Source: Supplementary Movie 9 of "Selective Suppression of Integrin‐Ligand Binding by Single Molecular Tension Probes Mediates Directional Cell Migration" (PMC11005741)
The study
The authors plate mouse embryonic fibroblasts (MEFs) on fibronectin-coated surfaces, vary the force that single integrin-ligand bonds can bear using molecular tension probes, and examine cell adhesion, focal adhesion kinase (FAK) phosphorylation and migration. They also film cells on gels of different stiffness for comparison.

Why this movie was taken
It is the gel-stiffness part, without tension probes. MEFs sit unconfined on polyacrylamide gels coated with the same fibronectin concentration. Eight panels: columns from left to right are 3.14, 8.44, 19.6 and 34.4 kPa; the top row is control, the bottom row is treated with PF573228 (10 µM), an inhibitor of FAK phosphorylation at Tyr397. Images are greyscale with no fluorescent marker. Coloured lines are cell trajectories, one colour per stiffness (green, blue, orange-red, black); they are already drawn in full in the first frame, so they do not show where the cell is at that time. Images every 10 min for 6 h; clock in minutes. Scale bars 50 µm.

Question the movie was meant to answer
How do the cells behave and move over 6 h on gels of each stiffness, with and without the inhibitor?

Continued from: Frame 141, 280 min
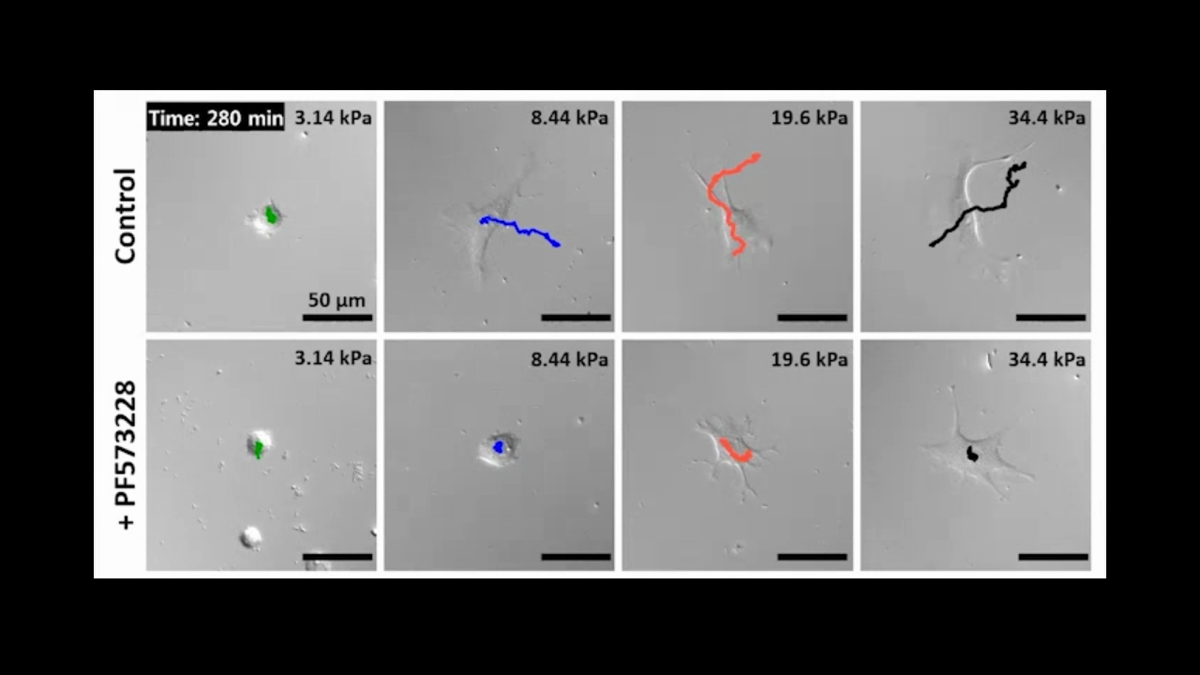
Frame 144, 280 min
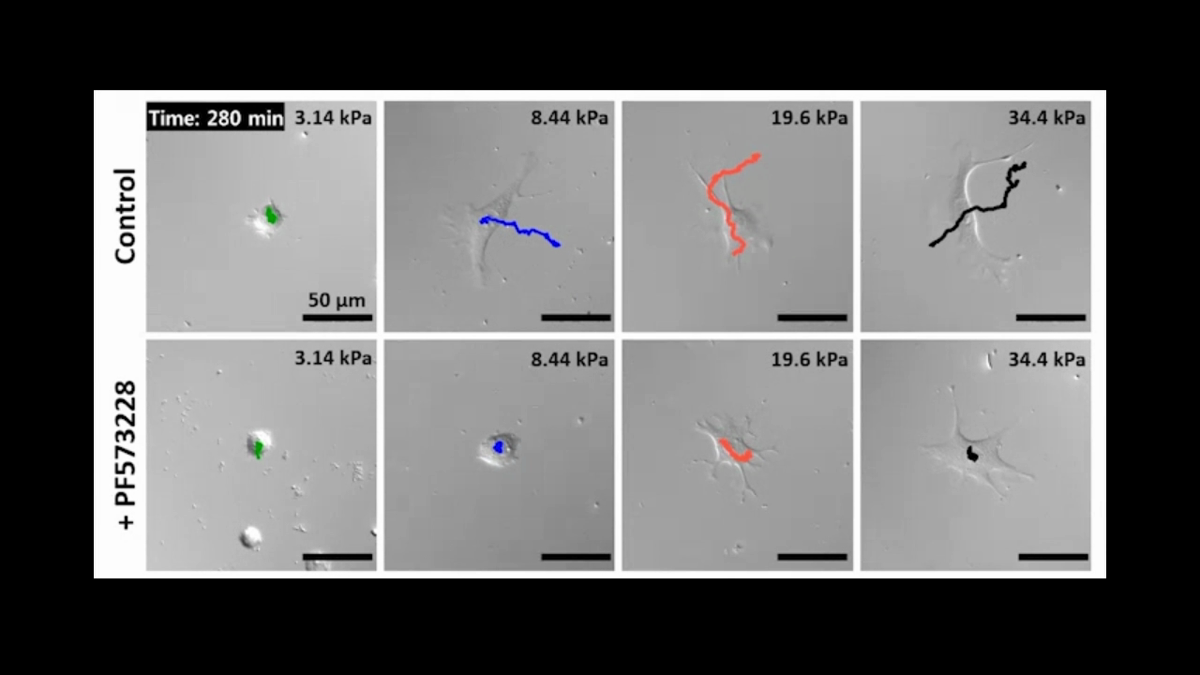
The system does not visibly advance here: the clock stays at 280 min, and the small differences in sharpness of the 8.44 and 34.4 kPa controls are too slight to count as movement. No rate or pause can be read from this interval.

The held state does show how the 34.4 kPa control is retracting. Its rear is one smooth concave arc, running from the thin upper arm around toward the lower extension. The middle has therefore been drawn in while both ends still hold, probably because contractile actin along the edge pulls against the last firm adhesions. The rear is only partly released, and those two ends would have to let go for the whole cell to follow.

Under PF573228, the stars on 19.6 and 34.4 kPa keep their many separate tips, with no comparable single rear. On 3.14 kPa, the control still carries short spikes around a tall body, so it remains active at its edge without spreading.

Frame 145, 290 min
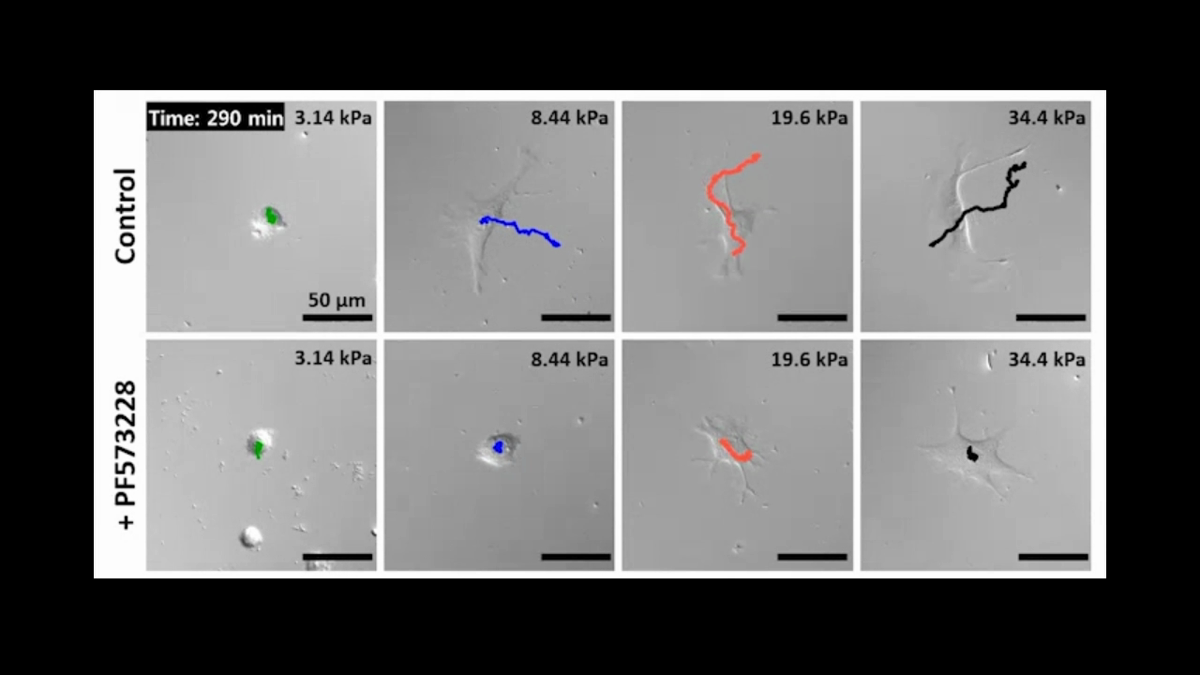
The 34.4 kPa control is pulling its rear forward against two ends that both still hold. The rounded rear arc straightens as its middle advances about 5 µm. The lower extension rearranges: its ruffled fan flattens into a faint, featureless sheet, and a taut strand thickens at its outer end. The upper arm is drawn into a straight line with a swelling near its far tip. Contractile actin along the rear is probably loading both anchorages, with lower adhesions perhaps beginning to weaken, but neither has let go.

The 19.6 kPa control swaps protrusions within the same 10 min. The broad sheet on its lower flank narrows to a side arm, and the lower end extends as two prongs in the direction of its track, so the leading end is still being re-formed. The 8.44 kPa control changes little.

Under PF573228, the 19.6 kPa cell shortens a few fine arms without its centre moving, and the 34.4 kPa star keeps its tips. On 3.14 kPa the control withdraws most of its spikes and rounds up, again failing to stabilise what it extends.

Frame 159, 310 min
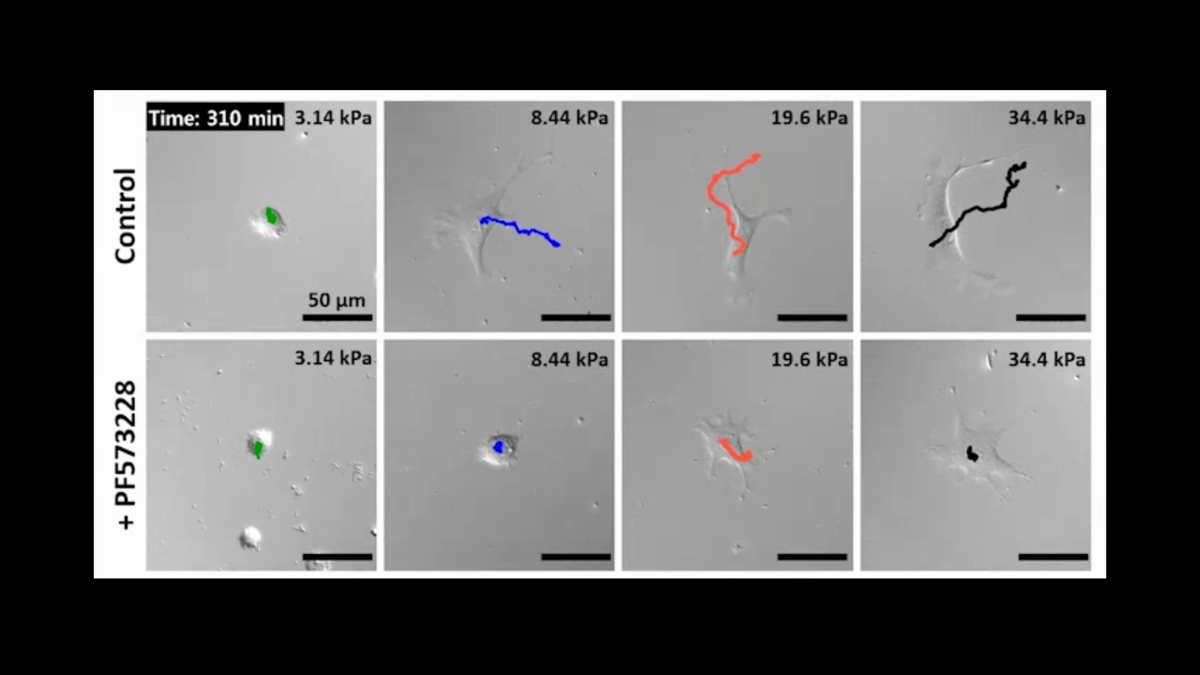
The 34.4 kPa control is now coupling rear retraction to advance at the opposite edge. Its concave rear moves forward by roughly 8–10 µm, while a thin sheet with small ruffles reaches a few micrometres farther ahead. The lower strand and a faint fan beside it persist, so that end still tethers the cell. On the upper arm, a thickening travels about 25 µm back toward the body, leaving a fainter thread whose far end stays where it was. The cell is probably recovering membrane and cytoplasm along a retraction fibre while the last adhesions at its tip still hold.

The 19.6 kPa control stretches its side arm by about 10 µm and spreads a faint sheet farther along its track, so it still pulls between two ends. The 8.44 kPa control fans out at its leading side as its lower arm shortens.

Under PF573228, the 34.4 kPa star finally changes: a thin sheet fills the bay between its two upper arms as the stout part of the upper arm shortens. It can evidently protrude between anchored tips, perhaps where tension has relaxed, yet its centre stays put. The cells on 3.14 kPa remain compact.

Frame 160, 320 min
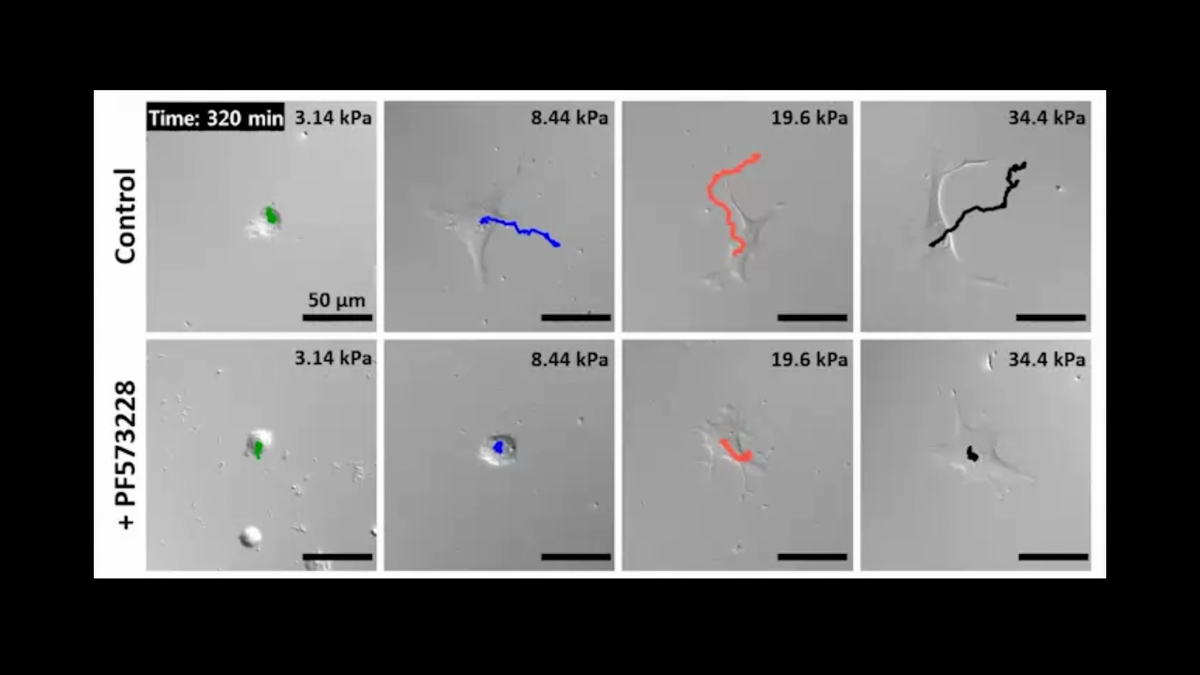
The 34.4 kPa control is now contracting its rear faster than it extends its front. Its concave rear moves another 5–7 µm forward while the leading margin barely gains ground, so the body narrows into a crescent. The lower strand still holds. The thickening on the upper arm creeps a few micrometres closer to the body; the thread beyond it fades, but fine detail is softer in this picture throughout, so a broken anchorage cannot be inferred.

The 19.6 kPa control resolves its pull between two ends: the side arm shortens by about 10 µm as the lower end spreads into a pronged sheet along its track. This fits new anchorage at the front paired with release at the side. The 8.44 kPa control gathers its ragged fan into a single pointed arm that reaches roughly 8 µm farther ahead, so its leading end is consolidating.

Under PF573228, the 34.4 kPa star keeps its tips, and the arc beside its upper arm begins to show again, so the sheet that filled it may already be withdrawing. On 3.14 kPa the control bulges unevenly on one side, still without a stable spread edge.

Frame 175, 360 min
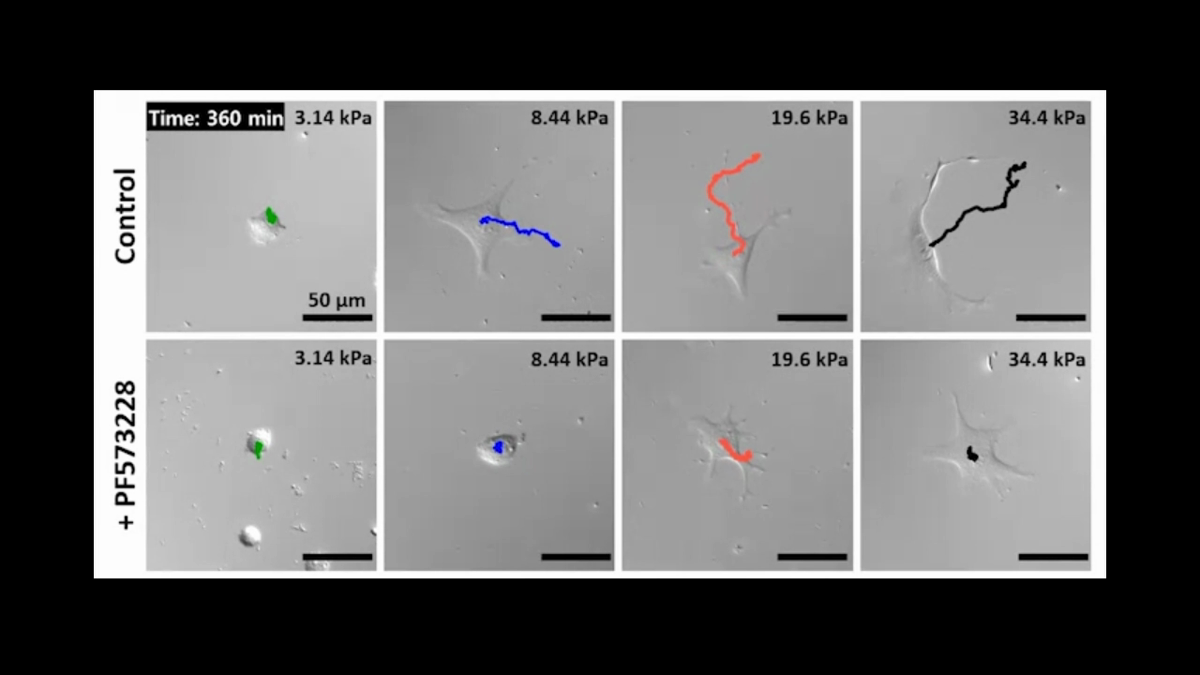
At the end of 6 h, the control fibroblasts that migrated are still re-forming fronts while pulling against tethers. On 34.4 kPa the rear arc moves about another 10–15 µm forward at its middle, a thin sheet spreads ahead of it, and a ruffled patch appears briefly near the lower strand. Both tethers remain: the lower strand, and the upper arm with a faint thread beyond its thickening. The 19.6 kPa control loses a lower prong, draws its side arm in, then extends it again into a three-armed shape. The 8.44 kPa control tightens its leading arm and body into concave edges between arms as its upper arm shortens, probably as contraction acts on firm anchorages.

Under PF573228, both stars stay nearly in place, while the 8.44 kPa cell briefly puts out short spurs, a weak protrusion without travel. On 3.14 kPa the treated cell remains compact; the control ends lower and broader than it began, with two pointed corners, so it has flattened a little without travelling.

Among these single cells, long travel occurs only on gels of 8.44 kPa and above and without the inhibitor, whereas spreading on the two stiffest gels survives it. The inhibited step is therefore probably polarisation or adhesion turnover, as in fibroblasts with kinase-dead FAK (PMC5311912).

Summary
Fibroblasts move by anchoring integrins to fibronectin, pulling with actomyosin, and releasing one side as the other protrudes. On 3.14 kPa neither cell travelled; the control kept extending and withdrawing spikes, probably because a yielding gel could not stabilise its adhesions, and flattened only slightly by 6 h. Controls on 8.44, 19.6 and 34.4 kPa spread by about 120 min, lost symmetry, then travelled. The 19.6 kPa cell moved from about 130–160 min, repeatedly exchanging arms. The 34.4 kPa cell was multipolar until one flank became taut at about 170 min; that flank crept until about 230 min, then swept some 50 µm inward by 320 min as a concave rear, and the cell finished as a crescent. The stout part of its upper arm drew back by roughly 35 µm between 290 and 360 min, leaving a faint thread that is probably a retraction fibre.

Under PF573228, the 19.6 and 34.4 kPa cells spread into many-armed stars but barely travelled, while the 8.44 kPa cell spread much less than its control. FAK signalling therefore seems less necessary for spreading on stiff gels than for turning traction into directed movement, in line with fibroblasts carrying kinase-dead FAK (PMC5311912).

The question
Partly answered. Comparing 0 with 360 min, control bodies end near their track ends, giving net displacements of roughly 60, 75 and 90 µm on 8.44, 19.6 and 34.4 kPa, against about 10 µm or less on 3.14 kPa. Treated cells moved about 10 µm or less, except on 19.6 kPa, where the cell drifted slowly by about 20–25 µm. The 120 and 220 min frames show that treated cells on the two stiffest gels spread without migrating far. One cell per condition cannot establish a stiffness ranking, and adhesions and FAK phosphorylation are not visible, so the mechanism remains inferred.

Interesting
First, the inhibitor blocked most spreading on 8.44 kPa but not on 19.6 or 34.4 kPa: there the treated cell grew from about 500 to 800 µm² while its control reached about 1400 µm². FAK activity may lower the stiffness needed to spread. Confidence is low, since the control was already partly spread at time zero. Test: measure spread area in many cells across finer stiffness steps and inhibitor doses, with FAK-null and kinase-dead cells.

Second, the treated 34.4 kPa cell kept several tips almost fixed from 120 to 360 min, apart from a thin sheet that briefly filled one bay, whereas the treated 19.6 kPa cell remodelled its arms. Slow release and poor polarisation could be separate defects. The difference is clear, its cause uncertain. Test: image paxillin lifetimes and a Rac activity sensor with traction microscopy.

Third, the 34.4 kPa control's largest displacement accompanied inward movement of a flank between two tethered ends. Rear contraction may establish polarity there. Confidence is moderate for the sequence, low for causality. Test: locally activate or inhibit RhoA at one flank while imaging myosin.

